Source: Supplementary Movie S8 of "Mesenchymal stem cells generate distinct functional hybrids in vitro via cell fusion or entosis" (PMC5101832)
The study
The authors co-culture mouse mesenchymal stem cells (MSCs) with mouse embryonic stem cells (ESCs), sort cells carrying both colours, and film how the two cell types interact.

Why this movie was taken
It belongs to a set following individual sorted cells live. MSCs express H2B-eGFP (green, chromatin) and ESCs express H2B-mRFP (red, chromatin). The cells were sorted as eGFP+/mRFP+/E-cadherin-negative, the class the authors use for an ESC inside an MSC, with no mixing of plasma membranes. No drug treatment is stated. Left panel: transmitted light (DIC) with both fluorescence colours overlaid; right panel: fluorescence alone. One frame every 6 min, clock in hours:minutes, 00:00 to 08:24. No scale bar is visible in the frames supplied.

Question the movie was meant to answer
What becomes of the red-labelled ESC and the green-labelled MSC over the hours after sorting?

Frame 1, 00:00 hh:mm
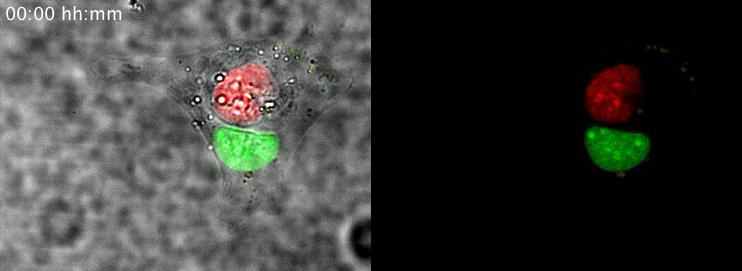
The system is probably a cell-in-cell pair, with a mouse embryonic stem cell (ESC) enclosed in a mesenchymal stem cell (MSC). H2B is a core histone, so each tag follows one partner's chromatin: H2B-eGFP for the MSC, H2B-mRFP for the ESC. The sort supports enclosure, because ESCs normally carry E-cadherin on their surface; an internalised ESC hides it, whereas membrane fusion should expose it. In entosis of epithelial cells, the inner cell sits in a host vacuole and may be digested by lysosomes, divide or escape; 12-18% were released in two cell lines [PMC9102690]. The movie asks which fate follows here.

At the start, the MSC is attached and spread, with thin cytoplasm reaching well beyond both nuclei. Its nucleus is a half-moon, flattened on the side facing the ESC, as expected if a bulky inner cell presses on it. Both chromatin masses are compact and separate, with no exchange of label visible. Brighter foci in each are probably chromocentres, and neither nucleus looks mitotic or fragmented, so the ESC chromatin is still largely intact. Refractile vesicles crowd around the ESC nucleus, and weakly fluorescent granules lie farther out; these could be lipid droplets, endosomes or lysosomes. No vacuole membrane can be resolved with confidence, so two nuclei sharing one cytoplasm remains possible.

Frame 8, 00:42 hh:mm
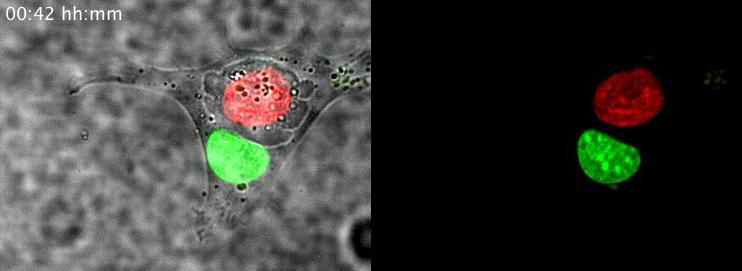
The ESC appears alive and mobile inside the MSC, with no sign yet of digestion or fusion. A continuous, lobed boundary now encloses the ESC nucleus and a rim of cytoplasm, with the MSC nucleus outside it. This is the membrane the first note could not resolve, so one shared cytoplasm becomes less likely. Focus has also shifted, and the ESC's plasma membrane cannot be told from a host vacuole membrane pressed against it.

The ESC nucleus passes from notched to round to a broad oval within 42 min, and the vesicles over it rearrange. The ESC's own actomyosin probably reshapes and turns it, though the MSC may also push. The MSC nucleus hollows slightly toward the ESC by about 00:30 and is nearly flat-faced again by 00:42, so the load on it may already vary; the change of focus could contribute. Both H2B labels stay separate; the MSC's sharper chromocentres are probably a focus effect.

The MSC's long arms and concave edges are now in focus and suggest traction between adhesions. Its weakly fluorescent granules gather in one arm, away from the ESC; if they are lysosomes, they are not massing on it.

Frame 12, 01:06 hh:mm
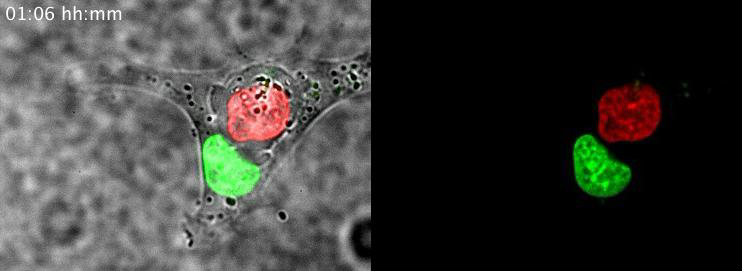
The MSC nucleus is being bent more strongly, probably by the ESC. Its face is nearly flat at 00:48, hollows by 00:54 and is deepest at about 01:00, turning the half-moon into a kidney shape whose hollow faces the ESC; it then holds to 01:06. Both nuclei shift toward the MSC's lower arm meanwhile. The ESC nucleus pushes out a blunt lobe toward the MSC nucleus by 00:54, then becomes squarer, so it is deformable too. It does not fill the hollow; rounded, folded edges lie there instead, so ESC cytoplasm or a bleb, backed by cortical tension, probably does the pressing. Tension from the MSC's own cytoskeleton could also bend its nucleus.

The enclosing boundary draws in and is harder to follow, through rounding of the ESC or a change of focus. A dark gap and separate H2B labels persist, giving no evidence of nuclear fusion.

Granules spread along the MSC arm, and a few weakly fluorescent ones now sit at the ESC nucleus's far edge. This weakens my earlier point that they stay away, but the chromatin remains intact, and overlap in depth could mimic contact.

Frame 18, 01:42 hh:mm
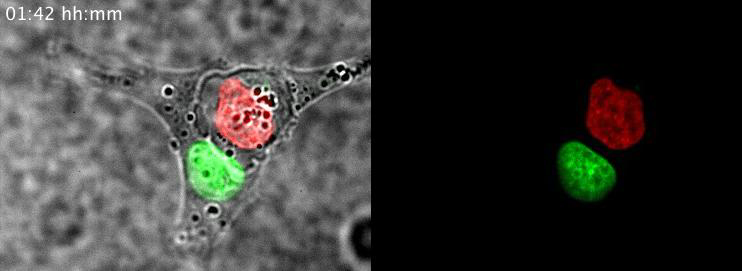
The load on the MSC nucleus proves temporary. The nucleus unbends from a kidney shape to a half-moon by about 01:30 and is straight-faced to gently convex by 01:42, as expected if an elastic lamina and chromatin recover once load is removed. The ESC nucleus moves closer from 01:18 to 01:30 while the hollow goes shallow, so it was probably not what bent the MSC nucleus. The folded edges in the hollow disappear, which fits a withdrawn ESC bleb, though relaxing MSC cytoskeletal tension could do the same.

The ESC is still reshaping itself: its nucleus is dented beside the vesicle cluster, rounds by 01:30, then pushes a lobe away from the MSC nucleus. The enclosing boundary is clear again, with ESC cytoplasm or vacuole space at its side, so the pair still looks like cell-in-cell.

Both H2B labels remain separate, with no fragmentation. H2B-mRFP dims by about 8% and H2B-eGFP by about 20%, and the MSC nucleus blurs along its lower side, so a change of focus is the main reason. Neither this nor the fading of the fluorescent granules shows digestion.

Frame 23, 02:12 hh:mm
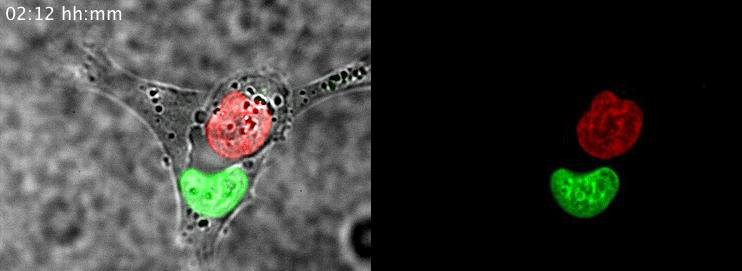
The MSC nucleus is indented again, so the load on it recurs rather than being a single episode. It keeps a nearly flat face until 01:54, begins to hollow at 02:00, then notches sharply by 02:06 and shifts farther down the MSC's lower arm. The space between the ESC nucleus and the bottom of the notch widens as the notch deepens, so the ESC nucleus is not the direct indenter. A smooth, vesicle-poor zone fills the hollow instead, strengthening the idea of a cytoplasmic bulge or bleb from the ESC; fluid in the vacuole could look similar.

The ESC nucleus rounds up but keeps a small lobe pointing away from the MSC nucleus, increasingly necked by 02:06. This may be a nuclear herniation or a constriction by cortex, but its chromatin remains continuous. Rings of H2B-eGFP in the MSC nucleus probably mark heterochromatin around nucleoli. The MSC also broadens and ruffles its left arm, so it remains motile. Neither death nor label mixing is visible.

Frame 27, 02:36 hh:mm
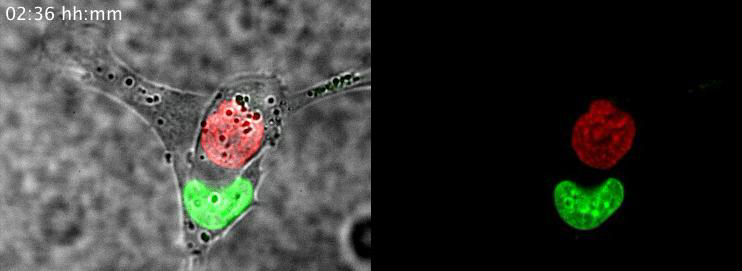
The load on the MSC nucleus, probably from the ESC, is now broad and sustained. The nucleus wraps into a deep, rounded cup by 02:36 and slides farther down the lower arm, while the gap between nuclei widens further. The enclosing boundary has drawn out into a smooth capsule running past the ESC nucleus into that cup. This supports ESC cytoplasm filling the hollow, though vacuole fluid remains possible. Blebs in other cells usually retract within minutes, so about 30 min of indentation makes my single-bleb idea less likely; a sustained bulge of the ESC body, or repeated blebbing, fits better.

The ESC nucleus flattens along its sides at 02:18, gains a second dent at 02:30, then rounds, leaving its outer lobe sharply necked. Such quick changes suggest a soft nucleus under shifting cortical or cytoskeletal force; the lobe stays attached, so this is not fragmentation. Vesicles redistribute along the MSC's left arm, probably by transport along its cytoskeleton. The H2B labels remain separate.

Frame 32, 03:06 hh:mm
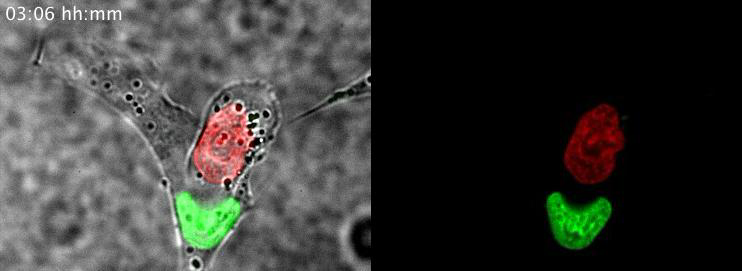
The pair is losing its connection on the far side of the ESC while the MSC spreads the opposite way. The left arm broadens into a sheet; the arm beyond the ESC thins at its base to a beaded strand by 02:54 and a bare thread by 03:00. Its granules withdraw outward, away from the pair, by more than half an ESC-nucleus width by 03:06. An arm being drawn in by the MSC should bring its contents inward, so this process may belong to a neighbour pulling away, or be an MSC arm pinching off while anchored outside the field.

The load on the MSC nucleus persists: its cup sharpens toward a V, with two horns flanking the capsule, is deepest at about 03:00 and eases slightly by 03:06. The ESC nucleus stretches toward it without entering the hollow, so cytoplasm or vacuole fluid still separates them.

The ESC nucleus's necked lobe broadens from 02:48 and merges back into an elongated oval. That makes lasting herniation unlikely and favours a reversible constriction. Vesicles slide off the nucleus to one flank, where a new dent forms by 03:06; they may press there, or simply fill a dent made by cortical forces. Folded H2B-mRFP bands around a dark centre probably outline a nucleolus or envelope fold. Chromatin stays intact and the labels separate, with no sign of digestion or fusion.

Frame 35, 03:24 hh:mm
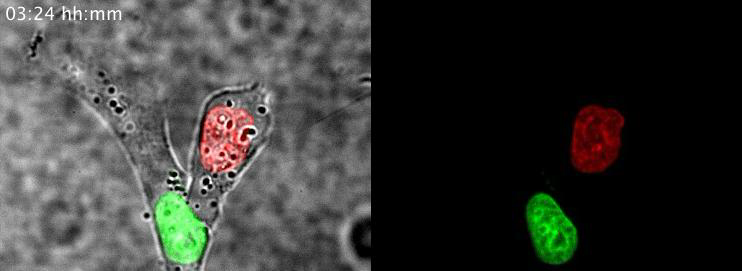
The ESC-bearing part of the pair is pulling away from the MSC's main body, and the load on the MSC nucleus lifts again. One horn of that nucleus sinks by 03:12, the V opens by 03:18, and by 03:24 it is a long oval aligned with the MSC's left arm. This repeated recovery supports elastic bending over lasting damage. The ESC nucleus recovers too: it backs away from the MSC nucleus and shortens from a stretched oval, about 1.5 times as long as wide, to a rounder one.

The thread beyond the ESC loses visible contact at the same time. It still reaches the ESC's outer flank at 03:12, is hair-thin by 03:18 and has withdrawn outward by 03:24. Lost tension along that line may therefore help unload both nuclei, besides movement of the ESC itself.

The capsule stretches into a tapered body with a ruffled outer edge and a stalk beside the MSC nucleus; a cleft deepens between it and the left arm, giving a Y. Vesicles gather in the stalk, right against the MSC nucleus's remaining hollow. The hollow therefore probably holds ESC cytoplasm rather than clear vacuole fluid. The ESC may be crawling outward or beginning to escape, or the MSC may be extending a new arm around it; full enclosure is less secure, because the ESC could also lie alongside. The flank dent smooths as vesicles leave it. Both H2B labels remain separate, with chromatin intact.

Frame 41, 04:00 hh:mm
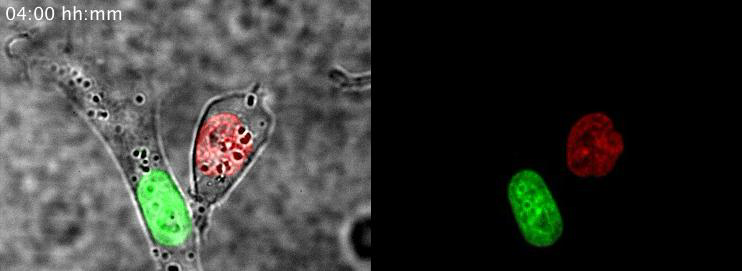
The ESC is now probably outside the MSC, either released from it or peeling off its surface. Its body draws in to its own tapered outline, and by 03:48 to 04:00 only its tapering end and a thin tail still touch the MSC's flank. The MSC keeps a nearly straight edge there, with a clear gap above the contact. The tail could be a trailing adhesion or a cytoplasmic bridge; these images cannot tell them apart. The "capsule" of earlier notes was therefore probably the ESC's own plasma membrane, and full enclosure at the start remains unproven.

The MSC nucleus loses its last angled face by 03:30, stays a smooth oval and moves toward the left arm, whose tip ruffles. This fits lasting release from the load and renewed polarity toward that arm. On the far side the last of the thread fades and a blunt, forked process tip stands some way off by 03:36; it is probably the recoiled end of the lost arm, or a neighbour's process.

The ESC nucleus still reshapes without its neighbour: its side lobe flattens at 03:42, returns at 03:48 and is deeply cleft by 04:00, beside vesicles. This favours forces inside the ESC. Both H2B labels stay separate, so neither chromatin shows fusion or digestion.

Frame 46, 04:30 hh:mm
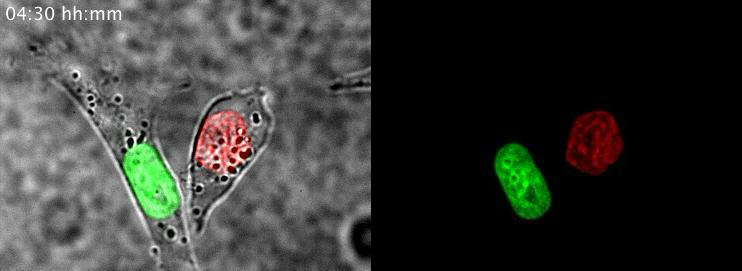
The ESC now looks like a separate cell resting against the MSC rather than one still connected to it. Its narrow tail stays in place while the MSC's flank shifts away from it, so that by 04:12 to 04:30 the tail ends in its own tapered point beside the MSC's continuous edge. This favours a trailing adhesion over the cytoplasmic bridge I left open, although a thin bridge at another depth could be missed. Vesicles enter the base of the tail, so it contains mobile ESC cytoplasm. A few fine strands become visible between the ESC's near edge and the MSC's flank by 04:18 to 04:30, so some adhesion or tether probably remains there.

The MSC nucleus travels steadily up the left arm, its chromatin rings keeping their arrangement and its outline smooth. It is therefore carried without much deformation or turning, probably by actomyosin or microtubule motors; forward movement of the whole MSC could add to this. A granule cluster stays just ahead of it.

The ESC nucleus's cleft shallows by 04:12, partly returns, then gives way to a faceted outline as vesicles spread over it, so reshaping continues. Both chromatin masses remain intact and their labels separate.

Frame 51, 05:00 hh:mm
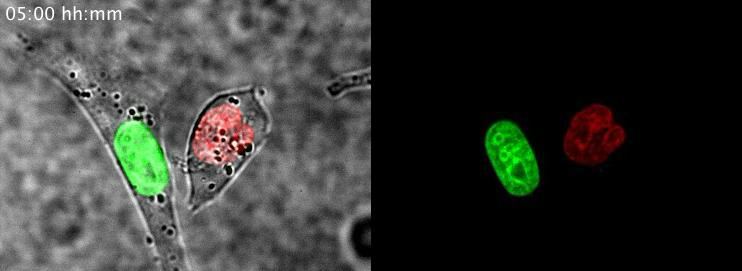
The ESC is now letting go of the MSC, which supports it being a separate cell. Its tail shortens and lifts off the MSC's flank, slowly until 04:48 and more clearly by 05:00, when open space separates the two. Only fine strands still cross the gap beside the ESC nucleus. They are probably retraction fibres or last adhesions, though a very thin membrane tether is possible.

The ESC nucleus rebuilds a lobe on its side facing away from the MSC: it bulges by 04:42, is notched at 04:48 and is sharply necked by 05:00. With the MSC receding, this again points to forces within the ESC. Vesicles crowd at the notch and may press there or simply occupy it. The lobe's H2B-mRFP rim around a dim centre could be an envelope fold or nucleolus. It remains attached, and earlier lobes resolved, so this is not evidence of fragmentation.

The MSC nucleus keeps advancing up the left arm behind its granules, smooth and undented. The H2B labels remain separate.

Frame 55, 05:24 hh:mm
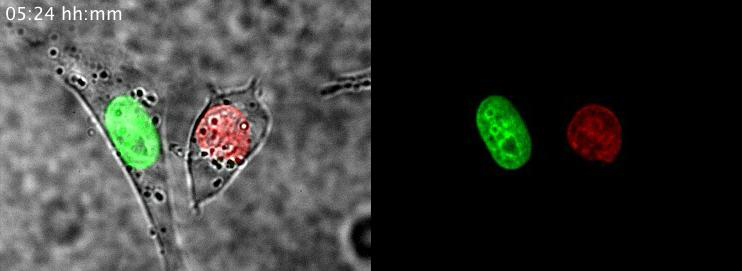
The ESC nucleus reverses its necked lobe again, confirming that the constriction is temporary and that the chromatin stays in one piece. The lobe looks almost cut off at 05:06, is still notched at 05:12, merges broadly by 05:18 and is absorbed into a nearly round nucleus by 05:24. Most vesicles have left the notch for the tail side of the nucleus by 05:12, before the lobe merges, and the nuclear edge they now line is flattened. This order fits vesicles helping to hold dents open, though shifting cytoskeletal forces could move both.

The ESC draws out spikes at the end opposite its tail, with a concave edge between them by 05:24. These are probably new adhesions under tension, suggesting that it remains alive and attached. Its beaded strands toward the MSC persist, so separation is incomplete.

The MSC nucleus continues up the left arm, smooth and with its chromatin rings in place, while the lower arm narrows behind it. This favours movement of the whole MSC accompanying nuclear transport. The H2B labels remain separate.

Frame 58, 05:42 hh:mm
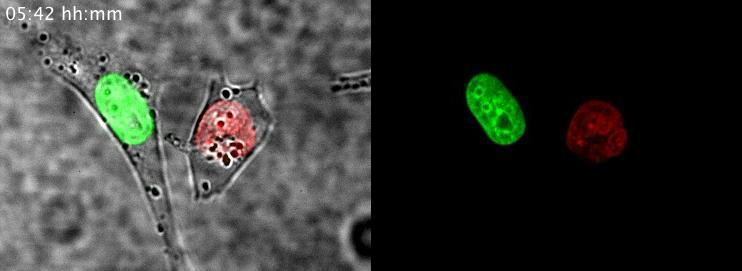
The ESC is changing from a tailed cell into a polygonal, better-anchored one. Its tail shortens and its end blunts into a two-cornered base by 05:42, while the opposite spikes persist and its outer flank becomes more angular. This probably reflects tension between several adhesions rather than movement in one direction. The beaded strand to the MSC remains, so detachment has stalled; a retraction fibre is likely, but a thin tether is not excluded.

The ESC nucleus deforms again: its tail-side edge is indented by 05:30, the outer side is notched at 05:36, and a lobe bulges there by 05:42. Vesicles that lined that edge now cluster over a dark pocket with little H2B-mRFP, bordered by chromatin. They may be sitting in an envelope fold, which supports their holding dents open, although shading by overlying vesicles could mimic a pocket. The chromatin remains in one piece.

The MSC nucleus continues up the left arm, undented, its chromatin rings still in the same order. The H2B labels remain separate.

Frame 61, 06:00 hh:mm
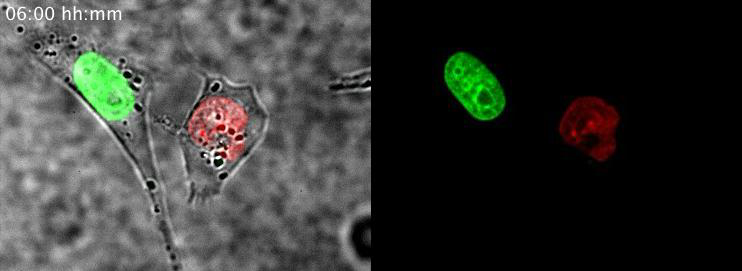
The ESC folds its nucleus more deeply, and the dark pocket I described now looks like a real infolding rather than only vesicle shading. It opens as a notch on the side facing away from the MSC at 05:48, cuts in to leave a C shape by 05:54, then partly opens by 06:00 as chromatin extends into a blunt lobe toward the base. Vesicles spread from their cluster into the cleft as it deepens, so they may wedge or hold it open, though cytoskeletal forces could fold the envelope and let them in. The H2B-mRFP mass remains continuous, as in earlier reversible folds.

The ESC's two-cornered base becomes a fringe of short spikes by 06:00, probably retraction fibres or filopodia at several small adhesions. The beaded strand still points at the MSC, but by 06:00 a narrow gap seems to lie between its tip and the MSC's edge, so any remaining link is unresolved.

The MSC nucleus travels faster up the left arm than before, still undented, while the lower arm narrows behind it, consistent with whole-cell migration. The H2B labels remain separate.

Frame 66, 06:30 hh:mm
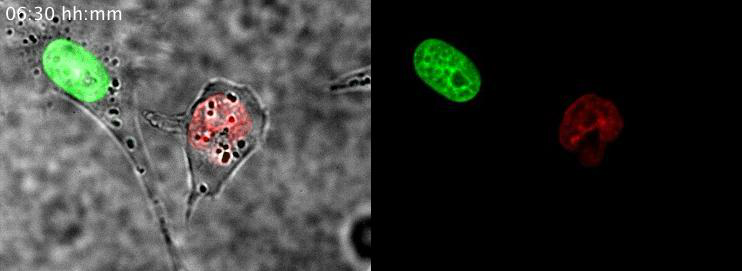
The ESC is reorganising its contacts, trading several small anchors for two processes. Its fringe of basal spikes gathers by 06:12, and the base draws up to leave one thin tail by 06:24 to 06:30, probably as weaker adhesions release under cortical tension. Meanwhile the beaded strand toward the MSC thickens into a blunt, two-edged finger with a curled tip from 06:06. This makes my retraction-fibre reading less likely: it is probably an ESC protrusion, although a thickened tether is possible. Its tip lies near the MSC's flank, but continuity is not resolved.

The ESC nucleus is cleft on its outer side by 06:12. The cleft partly fills in by 06:18, when a small lobe already points toward the base, and by 06:30 that lobe is longer, dim and necked. Vesicles leave the cleft and spread over the nucleus as the cleft fades, again linking them to dents without proving cause. The lobe may be thin or out of focus; it remains attached.

The MSC nucleus advances and tilts slightly, its chromatin rings keeping their order, while some granules now trail behind it. The H2B labels remain separate.

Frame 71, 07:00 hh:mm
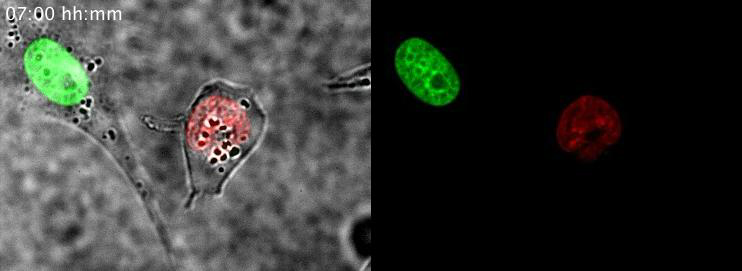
The ESC now appears free of the MSC, with no link to it visible. As the MSC's near edge moves away, the gap to the ESC's blunt finger widens, yet the finger's tip stays in place, neither pulled nor stretched. By 07:00 the finger is thinner near its base and still ends in a small free hook. This makes a load-bearing tether unlikely, although a very fine fibre could be missed; the finger is probably a protrusion held by its own adhesion, or partly retracting.

The ESC nucleus resorbs its basal lobe: the neck broadens by 06:36 and the outline is nearly round by 06:48, with chromatin still continuous. A dark pocket then widens again on the basal side as vesicles cluster there, fitting either wedging or filling of a fold. The base returns to two corners, so anchorage is still being adjusted.

The MSC nucleus moves mainly before 06:42, then slows, tilting slightly but staying undented. Granules draw up behind it, probably by cytoskeletal transport. The H2B labels remain separate, with no death or fusion visible.

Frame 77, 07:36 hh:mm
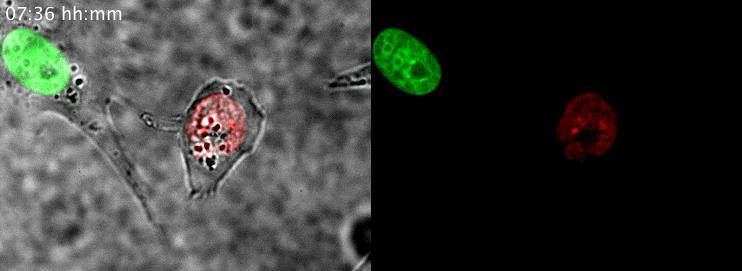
The MSC has resumed migrating away from the ESC, after the slowdown in my last note. Its undented nucleus advances steadily, a little faster after 07:24, with its chromatin rings in order, and reaches the edge of the field by 07:36. Granules string out behind it and then bunch close to it by 07:36, while the lower arm thins, as expected for a trailing edge being drawn in.

As the MSC's flank recedes, a rounded corner stands out from 07:30 opposite the ESC's finger, and from about 07:18 a faint line appears to run between the MSC's edge and the fingertip. A retraction fibre or fine adhesion may therefore remain. The finger is not visibly stretched, so any link probably bears little force.

The ESC nucleus forms a basal lobe by 07:06, which broadens and dims by 07:18; by 07:36 a small lobe lies on the MSC-facing side of the vesicle-filled pocket. This is consistent with continued internal remodelling. The base again blunts into short spikes. The H2B labels remain separate.

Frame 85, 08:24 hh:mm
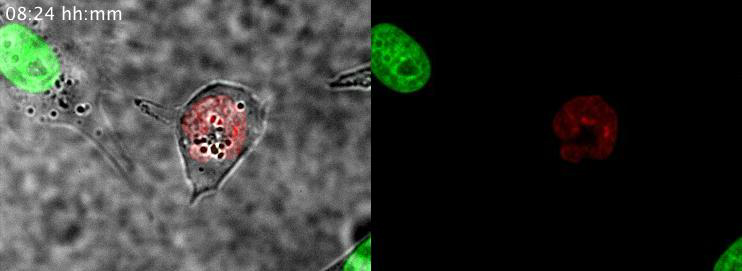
The MSC and ESC end the film as two living, separate cells. The MSC draws in its trailing arm, which is much shorter and fainter by 08:24, and its rounded corner opposite the ESC's finger flattens after 07:54 as the flank recedes. The finger is not dragged along: it stays in place, loses its hook and straightens into a tapered spike. Any remaining link therefore probably bears little force, though a very fine fibre could be missed. The MSC nucleus creeps on more slowly and is partly outside the field; what can be seen of it is undented, with granules dispersed behind it.

The ESC nucleus opens its pocket into a cleft on the MSC-facing side by 07:42, leaving a C shape that narrows by 08:18 and reopens somewhat by 08:24. Its H2B-mRFP mass stays continuous, and its spiky base gathers into one tail. Another H2B-eGFP nucleus, probably a different MSC's, enters nearby from about 08:00.

No fusion, digestion or division was seen over 8 h 24 min. The outcome fits ESC escape, but separation of a surface-attached pair remains possible.

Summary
The system is a closely associated ESC–MSC pair in which each H2B label follows one cell's chromatin. At 00:00 the ESC nucleus lies within the outline of a spread MSC, whose nucleus is flattened toward it. A lobed boundary encloses the ESC by 00:42. The MSC nucleus hollows by 01:00, relaxes by 01:42 and hollows again from 02:00, most deeply at about 03:00. The ESC nucleus stays out of the hollow; vesicle-bearing ESC cytoplasm lies there at 03:18 to 03:24, so the ESC body probably indents it, though the MSC's own tension may contribute. A thin process beyond the ESC thins to a thread and recoils outward by 03:24. Meanwhile the MSC nucleus springs back to an oval, the ESC nucleus shortens and the ESC body draws apart. By 04:00 only its tapering end and tail touch the MSC; the tail lifts off by 05:00, leaving fine strands. The MSC then migrates away along its left arm, probably by actomyosin-driven traction, and draws in its trailing arm by 08:24. The ESC stays in place, changing its adhesions and repeatedly folding its nucleus, with its chromatin continuous.

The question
The movie answers this partly. It shows clearly that the ESC and MSC become two separate cells, both apparently alive at 08:24, with no fusion, label mixing, digestion, death or division seen. The intermingled pair at 00:00 and 02:12, the separate outlines at 04:30 and 06:00, and the wide gap at 08:24 show this. Dying internalised ESCs in companion movies look different: their nuclei shrink, condensing in one case and rounding up in another, which this ESC nucleus never does. The authors' legend for this movie describes an internalised ESC escaping from MSC cytoplasm, and the sort and the 00:42 boundary support that. The images alone do not establish that the ESC began inside the MSC, because an ESC lying on or beside it would look similar in one focal plane. Escape is therefore the likely reading, and it is known in entosis [PMC9102690]. One pair cannot show how common it is.

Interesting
First, the ESC nucleus folds and reopens for hours, even after separation, often where vesicles gather (06:00, 08:24). Undifferentiated mouse ESC nuclei are irregular, and lamin A/C rises when they differentiate [PMC5237523]; lipid droplets can indent nuclei in hepatocytes [PMC10120019]. A soft envelope dented by vesicles or cytoskeleton would fit. I am confident of the folding but not the cause. Imaging lamin and vesicle membranes in 3D, with actomyosin or microtubule inhibitors, would test it.

Second, the pair separates just as the far-side process recoils (03:12 to 03:24). Loss of tension there may have unloaded both nuclei and let the ESC out, or ESC movement may have broken the connection. It is also unclear whether that process was the MSC's arm or a neighbour's. Membrane labels for each cell, and laser cutting of such a process, would separate these.

Third, the released ESC stays spread and spiky, unlike the compact colonies ESCs usually form. It may have lost E-cadherin or begun differentiating, which could also explain the E-cadherin-negative sort without enclosure. This is speculative, since a lone ESC may simply spread. Live surface E-cadherin staining before and after separation, then Oct4 and Nanog staining, would test it.

Fourth, mean H2B-mRFP falls by about 55% from 00:54 to 08:24, while H2B-eGFP falls by about 25%. An intact, still paired ESC nucleus in a companion movie fades by nearly half over 8 h, so bleaching is the likely main cause. The fall is fastest as the ESC nucleus shortens around 03:12 to 03:30, so part of it may also have left the focal plane. Unpaired ESCs imaged identically would test this.

